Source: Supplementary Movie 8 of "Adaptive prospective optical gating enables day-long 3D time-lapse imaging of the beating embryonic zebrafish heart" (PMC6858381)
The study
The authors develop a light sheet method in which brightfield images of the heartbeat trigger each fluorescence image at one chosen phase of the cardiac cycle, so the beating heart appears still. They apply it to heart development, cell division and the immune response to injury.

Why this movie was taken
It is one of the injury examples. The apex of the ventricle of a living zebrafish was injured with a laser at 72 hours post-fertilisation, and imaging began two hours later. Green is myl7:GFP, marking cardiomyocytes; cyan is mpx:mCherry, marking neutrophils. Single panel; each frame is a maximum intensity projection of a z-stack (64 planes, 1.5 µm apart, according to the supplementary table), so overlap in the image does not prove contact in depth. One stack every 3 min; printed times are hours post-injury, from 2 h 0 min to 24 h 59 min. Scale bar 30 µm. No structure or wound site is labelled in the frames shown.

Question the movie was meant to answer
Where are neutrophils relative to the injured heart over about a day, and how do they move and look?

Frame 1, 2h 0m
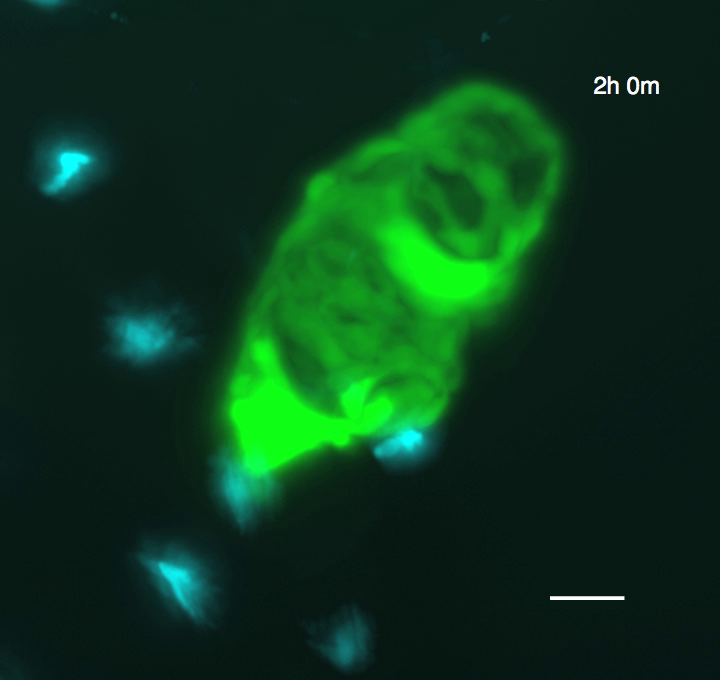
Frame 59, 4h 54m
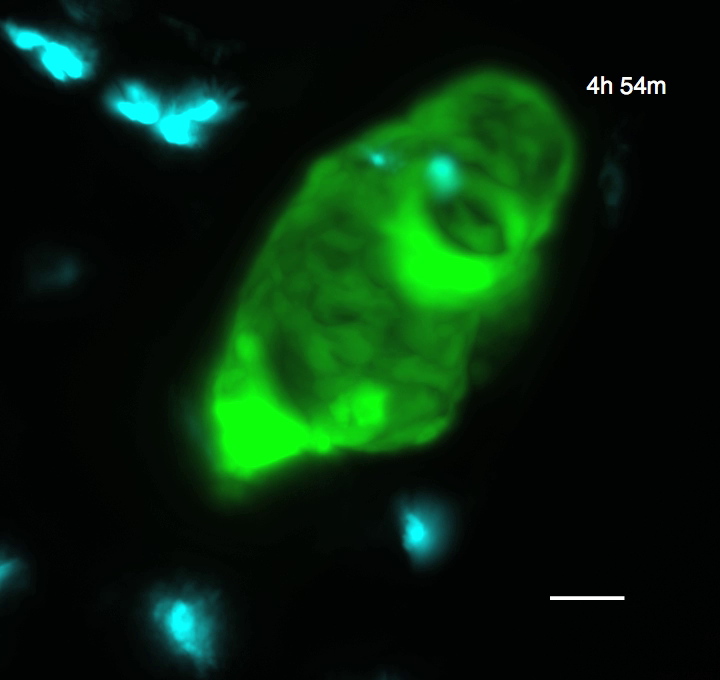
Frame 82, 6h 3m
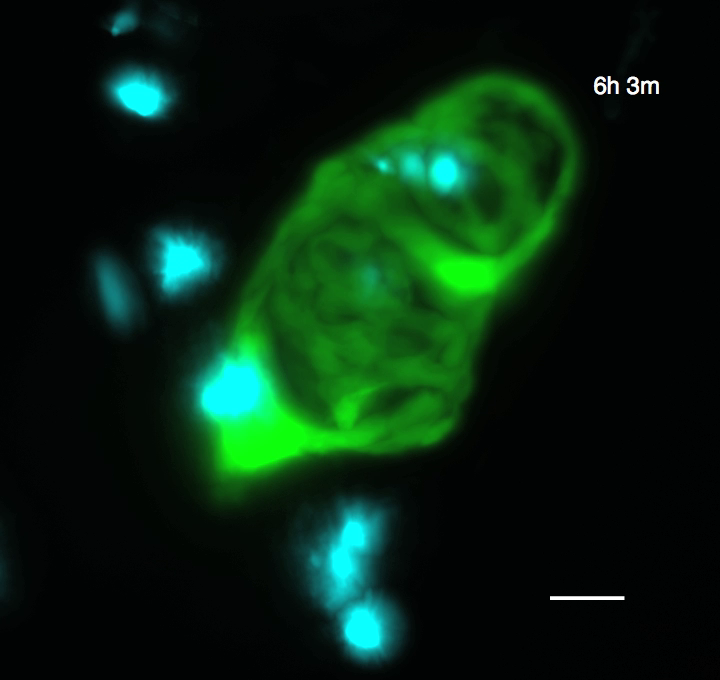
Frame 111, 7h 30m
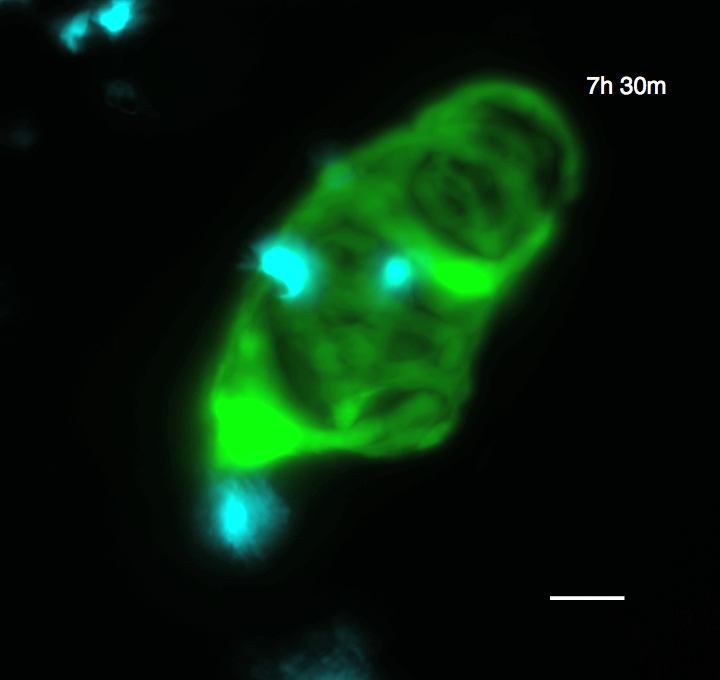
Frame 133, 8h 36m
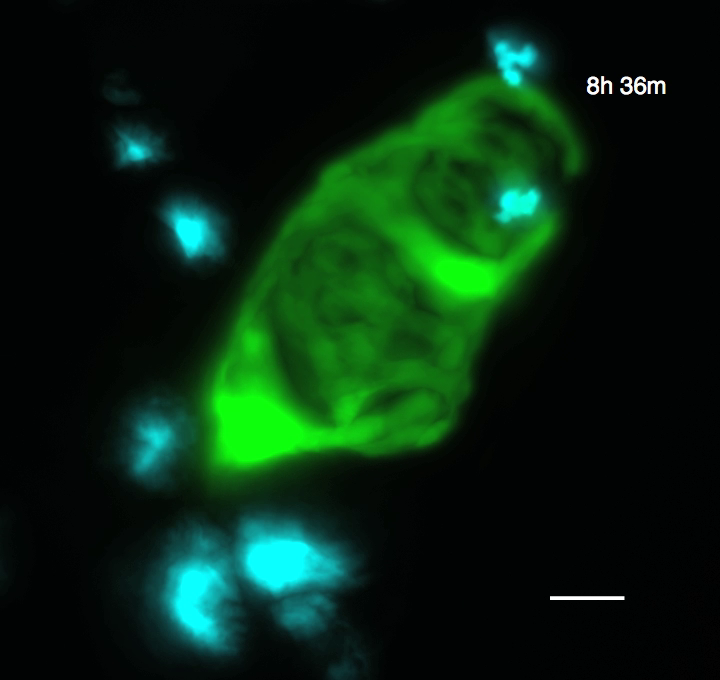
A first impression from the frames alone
The muscle view drifts slowly, resets at about 5h54m, then drifts the same way again at both ends of the heart. Seen: between 2h0m and 5h15m the bright band thickens, the opening beside it narrows to a slit, and the fold beside the wedge closes into a solid knob. After the odd stack at 5h54m the band is thin again and the fold is an open lens. From 6h to about 20h the fold closes gradually to a bar while the band thickens and encircles the opening. Inference: paired drift at two distant sites, already reset once, points to changing beat phase or heart orientation for much of the apparent closure. The notes left repair versus drift open and called the wedge region unchanged. Genuine late repair on top of drift remains possible, because the band closes further than it did before the reset.

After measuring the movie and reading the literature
Heart movie jumps to another view mid-recording
Once in this one recording, at 5h54m, the "frozen" heartbeat movie jumps to a different view of the same heart, probably a different moment of the beat, so muscle shapes before and after should not be compared as healing; whether the slower changes on either side are drift or tissue change is untested.

The test that would name the cause could not be run: no trigger log, brightfield or z-planes accompany the movie. What follows concerns one event in one heart.

The movie aims to hold a beating, laser-injured heart at one moment of its beat. The first reader proposed that two distant muscle features, a bright band beside an opening at the dim end and a fold near the bright wedge, drift together, reset at 5h54m, then drift the same way again.

The reset is real. It is the single persistent step in 460 stacks: masked heart dissimilarity is 0.218, against a median of 0.004 and at most 0.0125 elsewhere. Frame 79 alone has doubled outlines, as when planes in one stack catch different phases. In six minutes fold depth goes from 0.13 to 0.50, the opening from 624 to 3202 pixels, and the rim arc from 360 to 175 degrees. One near-stationary cyan spot moves about two half-size pixels and the heart hardly shifts. Growth or repair is too slow. Loss of gating and re-lock at another effective phase is the best inference; a sudden rhythm change is not excluded.

The paired-drift claim survives only in part. Before the reset the opening narrows, but the fold is already nearly shut. After it, the fold closes between 7 and 15 hours while the opening slightly enlarges; most encirclement comes after 19 hours with the fold static. Ten-frame changes are uncorrelated after the reset (rho 0.14, n=38). Body width at 65% of the axis rises before the reset and falls after it.

Some measurements favour drift. After the reset all three regions tested move back toward the pre-reset view, though at different times and incompletely, and whole-epoch trends of fold and rim correlate (-0.76). Drift along a curved phase path therefore stays open. So does wound-margin change: Fig. 4b puts the wound at the dim end, and later work in this model describes lesion regression by about 24 h.

None of four other movies shows a comparable reset; Movie 6 has transient failures that recover by eye, on a noisy background. The paper warns of arrhythmia and movement glitches and flags Movies 6 and 7 but not 8. Fig. 4b uses only post-reset frames. The nearest known result is thus the source's own caveat; what is added is the date of this event and the advice not to compare muscle shape across it. Interest is low.

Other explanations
1. Sudden real rhythm or contractility change with a correct trigger (~15%). For: injury disturbs rhythm. Against: frame 79 mixes outlines. Cannot be excluded.
2. Embryo rotation or shift in the agarose (~10%, and may have triggered the loss of lock). For: glitches from movement are described. Against: the cyan spot and whole-heart position barely move. Rotation in depth is not testable in a projection.
3. One continuous phase or orientation drift explains most of the slow change (~25%, judged apart from the cause of the reset). For: after the reset, 3 of 3 regions move back toward the pre-reset view; fold and ring could be passed in sequence. Against: they do so at different times, the match is incomplete, and body width trends oppositely in the two epochs at 2 of 4 cuts clearly and at the others in part.
4. Repair explains the whole closure (<5%). Against: the opening goes 624 -> 3202 in 6 min. A repair contribution to the late ring remains possible (~20-25%).
5. Display, bleaching or mask artefact. Rejected for the reset, because contours change. Not rejected for the fixed-threshold slow trends, which saturation and falling brightness can bias.

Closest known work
Nearest: PMC6858381 (source, opened). Same: gating is known to lose precision in injured hearts. What is left as new is only the dated event in this one movie and its consequence for reading muscle shape.
PMC9616726 (opened): same injury and gated imaging; apoptotic cells encircle the GFP-negative lesion, lesion size is steady at 2-6 hpi and mostly regressed by 24 hpi through budding and bridging. Differs: lesion surface measured; no reset described in the passages read.
PMC8601713 (opened): wound closure by cardiomyocyte bridging. Differs: wound area at 24 and 48 hpi; no phase-drift test in the passages read.
PMC7604347 (opened): immune cells in the same model, ring-like nfkb signal round the lesion. Differs: no myl7 shape drift in the passages read.
PMC4263077 (title and opening only): review of optical gating.

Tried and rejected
The first opening-area and encirclement metrics were set by inner strands; replaced by ray crossings at fixed thresholds with hand-placed centres. Silhouette area failed where neutrophils mask the wedge; replaced by cross-body widths, of which some threshold-40 cuts broke at the 65% and 80% positions. The fold-view comparison near frame 221 is spoiled by a neutrophil. Large frame jumps at 148, 150, 207 and 246 fall away once neutrophils are masked. Band width is limited by clipping. Movies 1-5 and 9 were not opened; from their captions none is a matched injured or uninjured myl7:GFP time-lapse control.

